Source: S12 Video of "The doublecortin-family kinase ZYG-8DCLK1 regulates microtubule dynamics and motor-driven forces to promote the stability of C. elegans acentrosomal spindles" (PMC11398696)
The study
The authors deplete ZYG-8 from C. elegans oocytes, whose meiotic spindles form without centrosomes, using an auxin-inducible degron, and ask what the protein does in the spindle.

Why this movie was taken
It is the no-auxin condition of a photobleaching (FRAP) experiment on microtubule turnover. The ZYG-8 AID strain carries degron-tagged ZYG-8, which is not depleted here because no auxin was given. Green is GFP::tubulin, marking the oocyte spindle; ZYG-8 also carries GFP, but the authors report it is undetectable at their live imaging settings. The oocyte was dissected into Meiosis Medium and filmed immediately on a spinning disk confocal (60x). Three frames precede bleaching; a 405 nm laser then bleached a small region near the spindle center at time 0. Single panel; clock in min:sec, from -00:01 to 01:58. Scale bar 5 µm.

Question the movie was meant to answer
What happens to the GFP::tubulin signal in the bleached region near the spindle center over about two minutes, and on what timescale, when ZYG-8 is present?

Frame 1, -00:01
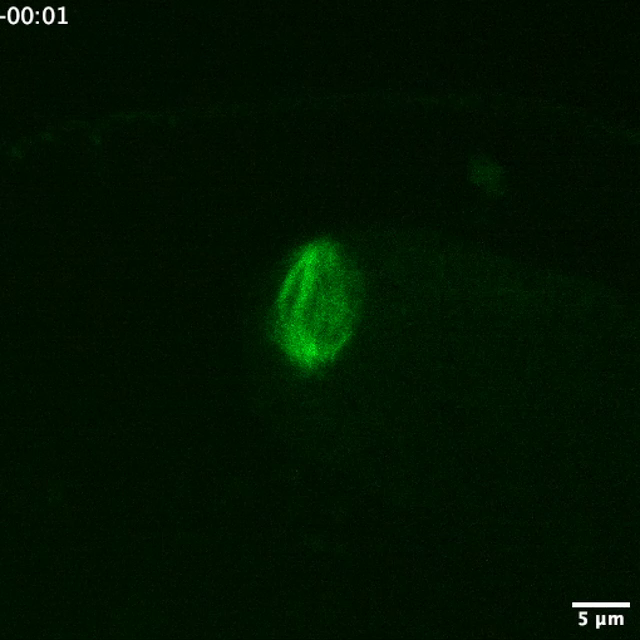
The oocyte has built a bipolar meiotic spindle without centrosomes. From other work, C. elegans oocytes make microtubules near the chromosomes, then motors and crosslinkers bundle them, sort their minus ends outward and gather those ends into poles. The resulting array consists largely of short, overlapping microtubules running alongside the chromosomes.

Here GFP::tubulin shows an intact array about 11-12 µm long and 8 µm wide. Its bundles run lengthwise and converge at two opposite ends, with dense polymer at one pole and along one flank. The darker lanes between bundles probably include space occupied by chromosomes, which are unlabelled, so I cannot assign an exact meiotic stage. The faint cytoplasmic signal is consistent with a pool of soluble tubulin that can exchange with the spindle.

This steady shape says nothing about how long each tubulin subunit stays. Bleaching near the center will mark the resident subunits dark, without necessarily removing the microtubules. Signal could return as microtubules depolymerize and regrow with fluorescent tubulin, or as unbleached polymer slides in; the shape of recovery should help separate these. ZYG-8, a doublecortin-family kinase, is present, so this oocyte gives the reference rate. One second before bleaching, the spindle is bipolar and its center is still labelled.

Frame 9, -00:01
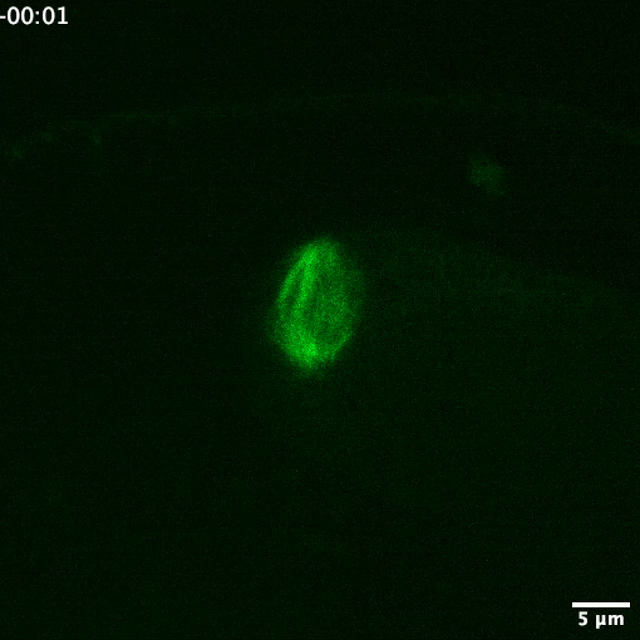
The spindle has not visibly changed: the same GFP::tubulin bundles converge on the same two poles, the dense pole and flank keep their polymer, and the center is still labelled. The clock still reads -00:01, so too little time has passed for bundles to rearrange noticeably.

The two frames therefore serve as a pre-bleach baseline. The spindle is not collapsing, elongating or drifting, and ordinary imaging has not obviously dimmed it, so a sudden loss of signal at the center could be assigned to the laser. A constant outline is also what a spindle would show if tubulin were being added and lost at equal rates, so this stability does not mean that the microtubules are static. Turnover is still hidden because incoming and departing subunits carry the same label.

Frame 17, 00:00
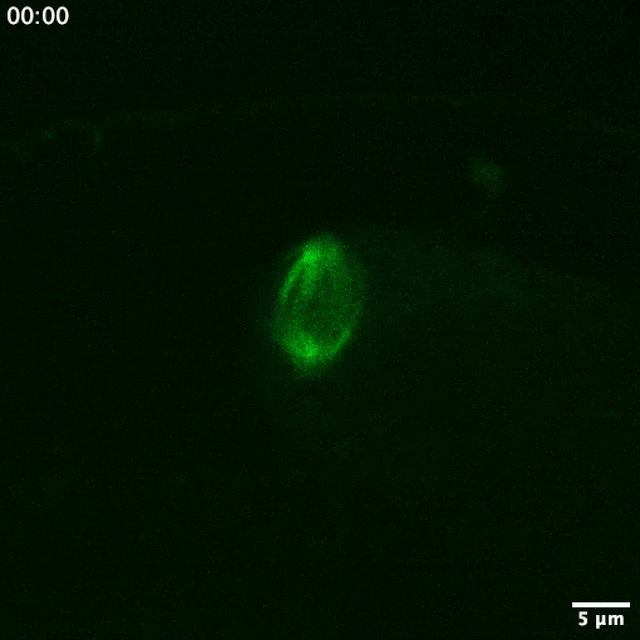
The laser has now marked the tubulin in the middle of the spindle by destroying its fluorescence, so old and newly arriving subunits can be told apart there. GFP::tubulin drops abruptly across the central region, and the long inner bundle that ran toward the opposite pole now seems to end partway, while both poles and the flank bundles near them stay labelled. The spindle keeps its length, width and two poles, so its microtubules most likely still span the dark zone with bleached subunits; severing or mass depolymerization would probably have let the array buckle or shrink.

The center is dim rather than empty. The remaining signal may be incompletely bleached polymer, light from microtubules above and below, or fluorescent tubulin already exchanging in. The opposite pole also looks denser, more likely from a small focus change than from polymer gained within a second. This is the starting point for recovery; turnover is not yet measurable.

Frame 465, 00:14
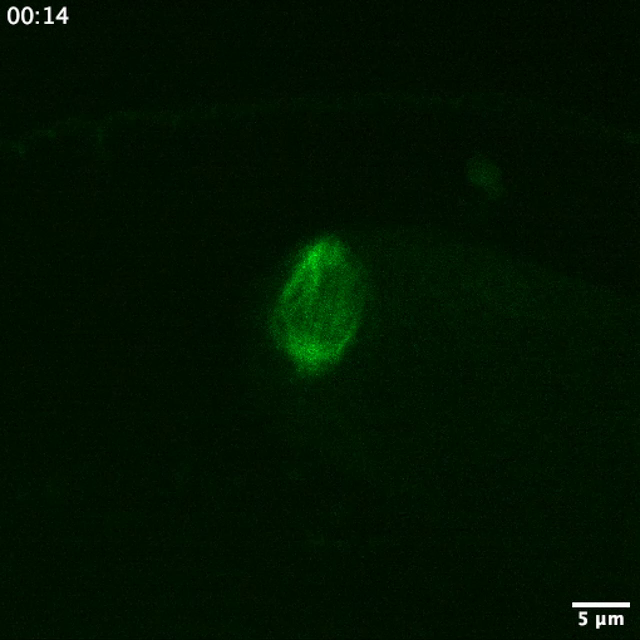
The spindle has begun rebuilding its labelled center by exchanging bleached tubulin for fluorescent tubulin. GFP::tubulin in the bleached zone climbs from about 55% to 68% of its pre-bleach level in 14 seconds, so well under half of the lost signal is back. By 12-14 seconds fine lengthwise bundles run through the zone again, linking the two halves of the array. Free tubulin should diffuse across so small a region in about a second, so this slower return, in fibres, mostly reports microtubules losing old subunits and growing or nucleating anew.

The middle refills first, and no bright front advances inward from either pole, which favours local assembly over inward sliding of labelled polymer. The darkest parts of the zone meanwhile move outward, by about 1-2 µm toward the poles, and the poles dim slightly. That would fit old, bleached polymer moving poleward as new polymer forms between, as reported in other C. elegans oocytes (about 8.5 µm/min; PMC8225387), but uneven local recovery, a slight tilt or imaging bleaching could contribute.

Length and bipolarity hold throughout, strengthening the view that the laser bleached the microtubules without destroying the array.

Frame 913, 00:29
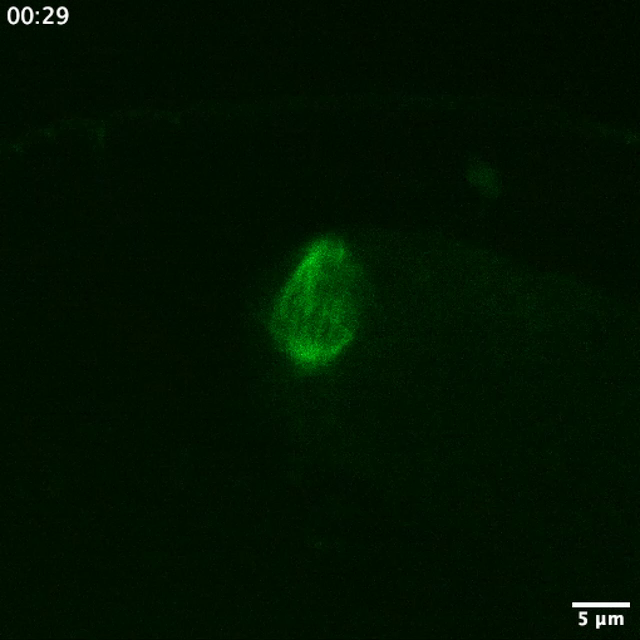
The spindle keeps exchanging tubulin, and by 29 seconds the bleached zone can no longer be picked out by eye as one separate dim region. GFP::tubulin there has risen from about 68% to 73% of its pre-bleach level, and it marks lengthwise bundles through the center more distinctly, including an inner bundle that runs from one pole well into the middle. The gain is smaller than in the first 14 seconds, as expected if short-lived microtubules are replaced first. A simple exponential through these points gives a half-time of roughly 12-17 seconds, depending on whether dimming of the whole spindle is corrected for. Tubulin at the poles of other C. elegans oocyte spindles returned with a half-time near 15 seconds (PMC9757581), though about 5 seconds has also been measured (PMC8225387).

Part of the zone blends in because its surroundings fade: the pole opposite the dense one loses about a sixth of its signal over this interval. Bleached polymer moving poleward could do that, as could a tilt or focus change. The new signal still follows existing bundle directions, so growing microtubules are probably being guided or crosslinked into the old architecture. No labelled front moves in from the poles. The two poles persist, so the array outlasts many of its subunits.

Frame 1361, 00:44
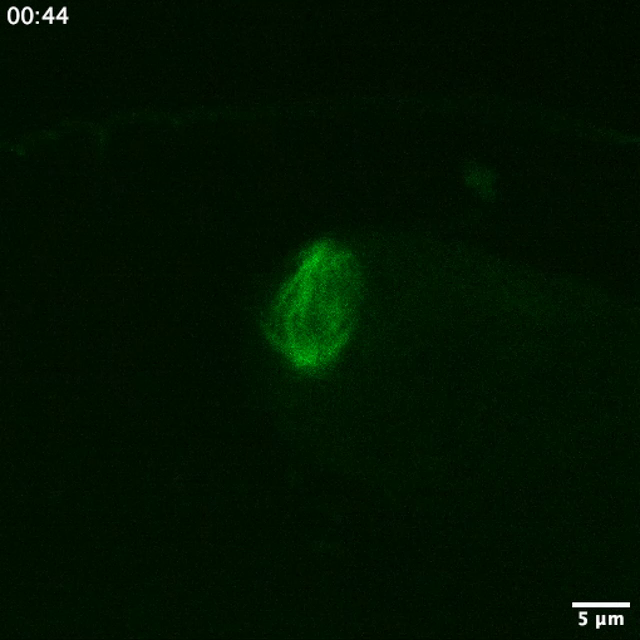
The spindle is still slowly replacing bleached tubulin at its center, with the fast part of the recovery behind it. GFP::tubulin in the former bleached zone edges up from about 73% to 78% of its pre-bleach level while the whole spindle stays about as bright, so the gain is local and not a general brightening. More than three quarters of the rise so far came before 29 seconds. The slower gain could be longer-lived microtubules turning over, or labelled bundles shifting into the middle.

Bundles run through the zone almost from pole to pole, and they curve around a dim oval lane. A lane outlined by bundles fits a chromosome with microtubules running along its sides better than leftover bleached polymer, but the chromosomes are unlabelled, so this is a guess.

The pole that faded by 29 seconds has regained part of its signal, so that loss was at least partly a tilt or focus change, or a passing rearrangement. Individual bundles shift while spindle length and both poles hold, as expected if crosslinkers keep the array together while its microtubules come and go. A slow fraction could still be bleached.

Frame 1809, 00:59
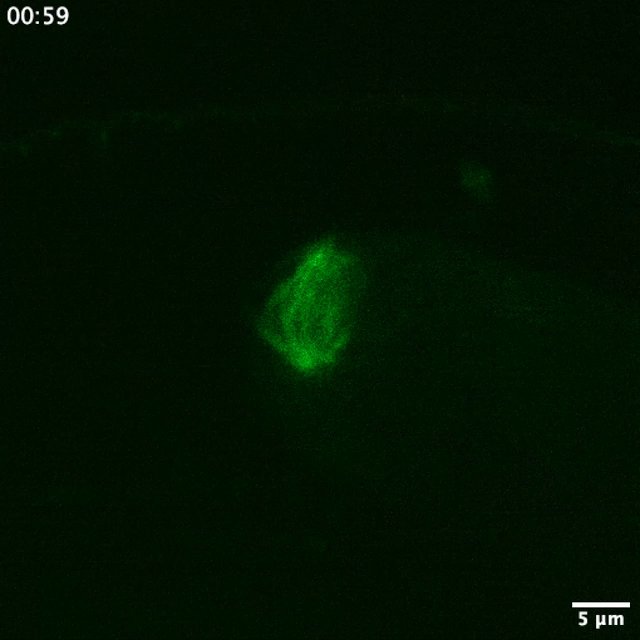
The spindle is close to a steady state, in which tubulin turnover no longer visibly changes how much labelled polymer its center holds. GFP::tubulin in the former bleached zone looks about as strong as 15 seconds ago and follows several lengthwise bundles between the poles. This supports the earlier reading that most of the visible recovery came within the first half minute, although ongoing exchange is now hidden because labelled subunits largely replace labelled ones.

The bundles themselves still rearrange. Fine strands now cross the middle where a dim oval lane stood out, which weakens my suggestion that it marked a chromosome; a bundle moving sideways or a small focus shift could have altered it. One flank bows out to a sharper corner while the opposite flank is fainter, probably from bundles splaying or the spindle tilting slightly. Pole-to-pole length holds, so these shifts are not elongation or collapse.

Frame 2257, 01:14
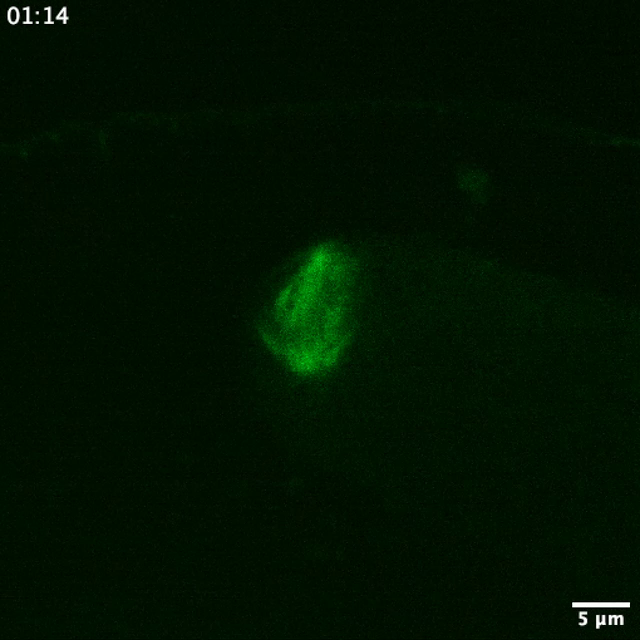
The spindle keeps its overall polymer and two poles while its bundles regroup, so the array is steady as a whole but not in its internal arrangement. GFP::tubulin still fills the former bleached zone without a clear further rise, consistent with the fast exchange being over.

From about 01:07 the fine central strands give way to a thicker bundle running from one pole into the middle. A shorter bundle beside it becomes separated by a narrow dark slit, and the flank loses its continuous outline, leaving labelled polymer mainly near the opposite pole. This builds over several seconds and persists. Crosslinkers and motors could be zipping neighbouring microtubules together while others shorten, but a slow roll of the spindle, bringing different bundles into the focal plane, would look much the same.

The gaps are narrow and lie off to one side, so they are unlikely to be returning bleached tubulin. Pole-to-pole length hardly changes, giving no sign of anaphase elongation.

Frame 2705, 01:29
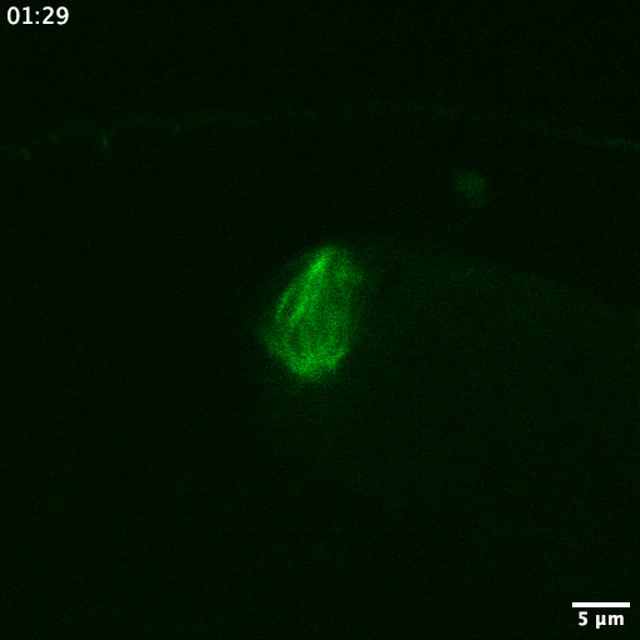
The spindle keeps gathering its bundles into the same two poles. The GFP::tubulin bundle that looked short and separate at 01:14 lengthens or comes into view over the next several seconds, until it runs alongside the thicker bundle and meets it at one pole. The dark slit between them becomes longer and cleaner, so it is probably the space between two bundles sharing a pole, perhaps occupied by a chromosome, rather than a place where polymer was lost.

Minus-end motors and crosslinkers could be focusing these ends. However, the whole spindle brightens by about 5% and its bundles look crisper as this happens, while a flank bundle near the opposite pole blurs. A slow roll or focus shift, bringing more of the array into the focal plane, fits that combination well; a real gain in labelled polymer is also possible.

The former bleached zone brightens only in step with the rest, so there is no sign of further recovery specific to it. Fine strands now run from it into the opposite pole, so recovered polymer is integrated into the array, and pole-to-pole length holds.

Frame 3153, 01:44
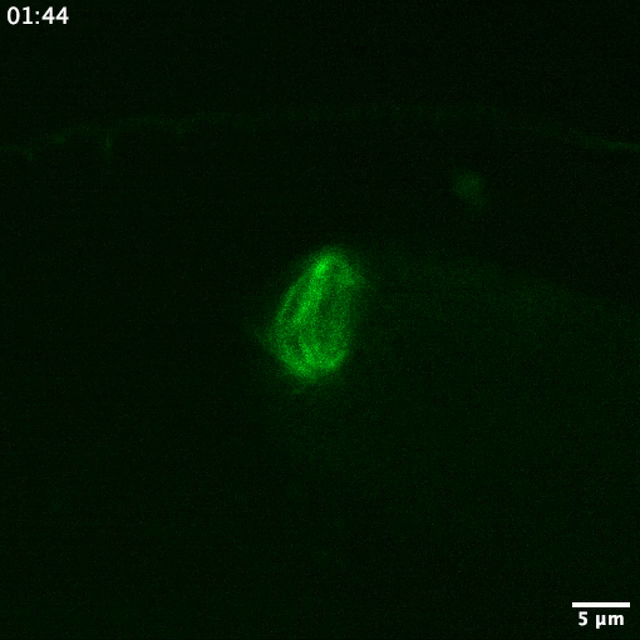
The spindle keeps its two poles while the bundles between them continue to shift, so the array remains in a dynamic steady state. The GFP::tubulin bundle beside the dark slit now continues along the flank toward the opposite pole, giving that side a nearly continuous edge again. The flank's loss of outline at 01:14 was therefore not lasting. The thick inner bundle becomes broader and less crisp.

Over the same seconds, the opposite pole changes from a diffuse mass into separate curved bundles with small dark gaps between them. Bundles may be splaying and regrouping there. The whole spindle also brightens by another 5%, most at the pole where the thick bundle ends. A slow roll or focus shift could do all of this, and I favour it as at least part of the cause.

The former bleached zone shares in that brightening without gaining on its surroundings, so this is not a second phase of recovery, and its strands stay joined to bundles at both poles. A dim lane lies beside the thick bundle again; its coming and going makes it poor evidence for either a chromosome or a bleached remnant. Pole-to-pole length still holds.

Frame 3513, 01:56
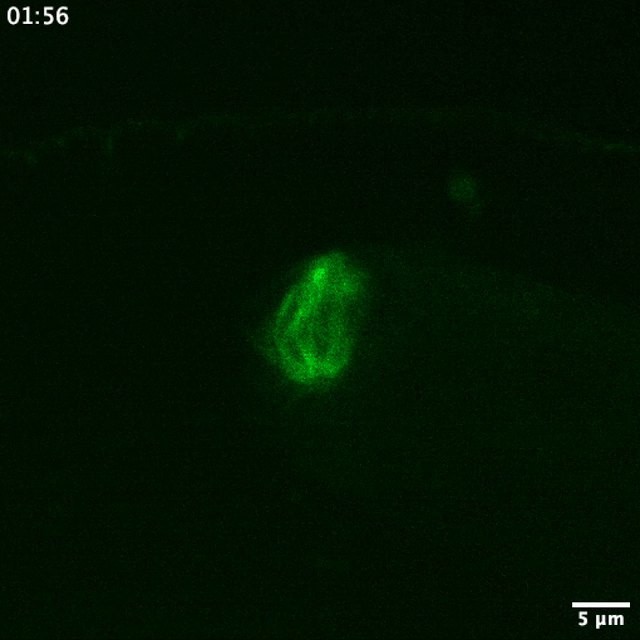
The spindle is much as it was before bleaching in length and polarity, with two poles about 11-12 µm apart, although much of the tubulin bleached at its center has been replaced. The former bleached zone now dims by a few percent while the whole spindle keeps its brightness, so polymer at the center is being redistributed or is leaving the focal plane; recovery has not resumed.

The bundles keep regrouping. Over the last several seconds GFP::tubulin strands separate around a dim lengthwise lane in the middle and curve together at the opposite pole, while the thick inner bundle narrows and brightens where it enters its own pole. Motors and crosslinkers may be drawing microtubules together there, but a slow roll could do the same. The lane is probably space between bundles, perhaps holding a chromosome, since bundles border it on both sides and it darkens in a center that had already refilled. Unrecovered bleached polymer would have been dim throughout.

With ZYG-8 present, then, the oocyte keeps a lasting bipolar array from rapidly exchanging microtubules. What ZYG-8 contributes to that rate requires the depleted condition.

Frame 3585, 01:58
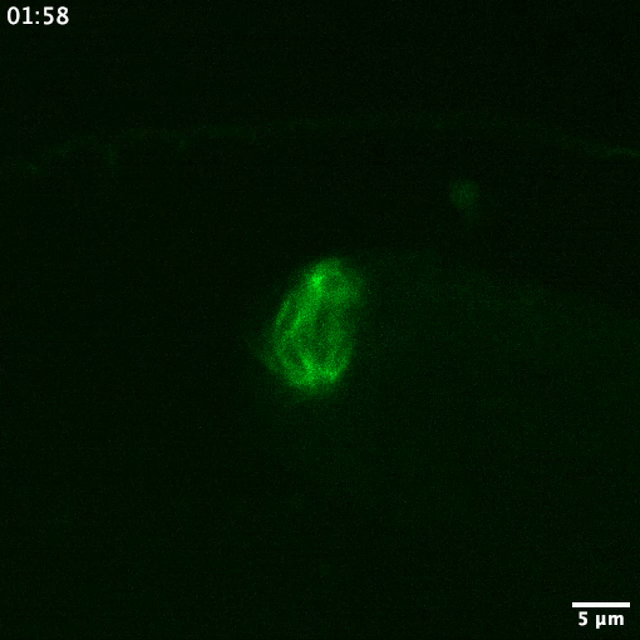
The spindle has not visibly changed its organization in these last two seconds: GFP::tubulin bundles still run from pole to pole around the same dim central lane, and the former bleached zone is no brighter. The spindle, the faint outer boundary line and the small labelled body all shift about half a micrometre or so the same way, so the sample moved as a whole and the spindle was not pulled through the cytoplasm. The body lies outside the oocyte's faintly labelled cytoplasm, in the dark space between its surface and the outer line, so it is not a cytoplasmic structure; the first polar body is a reasonable guess. The slightly crisper bundles at both poles are within the range of a small focus change.

The movie therefore ends with a bipolar spindle of unchanged length whose center made most of its recovery within about half a minute. That timing and the lack of a labelled front moving inward favour microtubule turnover, probably disassembly and regrowth within a crosslinked scaffold, with some poleward movement of polymer possible. The dim lane could be a gap between bundles or a chromosome, and unrecovered long-lived polymer cannot be excluded.

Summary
The oocyte maintains a bipolar, acentrosomal spindle, which other work shows is built of short microtubules (PMC8225387) that motors and crosslinkers gather into poles. At -00:01, GFP::tubulin marks lengthwise bundles in an array about 11-12 µm long. At 00:00 the laser darkens tubulin across the center to about 55% of its earlier level without collapsing the array. The center climbs to about 68% by 00:14, 73% by 00:29 and 78% by 00:44, then levels off by about 00:50, so fluorescent subunits replace bleached ones while the spindle keeps its length. The middle refills first, with no labelled front moving in from either pole, which favours local disassembly and regrowth. The darkest bands shift 1-2 µm outward over the first 15 seconds, so poleward movement of old polymer, as reported elsewhere, may also take part.

From about 00:44 to 01:58 the bundles keep changing arrangement: a flank bows out, paired bundles converge on one pole, and strands later border a dim central lane. After about 01:05 the whole spindle brightens by more than a tenth, the center no faster than the rest, so some of this probably reflects the spindle rolling through focus. Both poles persist, with no sign of anaphase elongation.

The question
With ZYG-8 present, GFP::tubulin at the spindle center falls sharply at 00:00 and returns with a half-time of roughly 12-18 seconds, depending on correction and fit window. That is close to the 15 seconds reported for tubulin at the poles of other oocyte spindles (PMC9757581) and slower than the 5 seconds reported for the center (PMC8225387). At 00:59 the zone is at about 78% of its pre-bleach signal, or about 95% once the whole spindle's remaining loss, partly caused by the bleach itself, is allowed for. Tubulin there therefore turns over within tens of seconds, inside a spindle that lasts longer. The movie answers the question well for this oocyte, but the recovered fraction is uncertain because tilt and focus change the signal, and a small slow fraction could remain bleached. One control oocyte cannot show what ZYG-8 contributes; that needs the depleted condition.

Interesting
1. The bundles rearrange while spindle length holds: a dark slit separates two bundles at 01:29, and a lane opens in the center by 01:58, after that center had already refilled. Motors may be regrouping bundles around chromosomes, or the spindle may be rolling. I am fairly sure of the altered pattern, but unsure of its cause. Fast z-stacks with labelled chromosomes would separate these.

2. One flank bows to a sharp corner by 00:59, pointing toward the nearby oocyte surface, and a faint strand lies outside the main outline there at 01:58. A bundle may be splaying around a chromosome or touching the cortex. The unbleached, metaphase-arrested control in the same study also has angular flanks, with a chromosome at one flank, so bleaching need not be the cause. Confidence is low; labelled chromosomes and three-dimensional imaging would test it.

3. A faint GFP-positive body lies outside the oocyte's cytoplasm, between its surface and an outer boundary line, and moves sideways by nearly 2 µm relative to the spindle from 00:00 to 01:58. It could be the first polar body, which is extruded into the inner eggshell layer (PMC1635065); the spindle would then be in meiosis II. In the study's unarrested control a histone-positive body beside the spindle also changes position relative to it over minutes. The relative shift is moderately certain, the identity a guess; membrane and histone markers would resolve it.

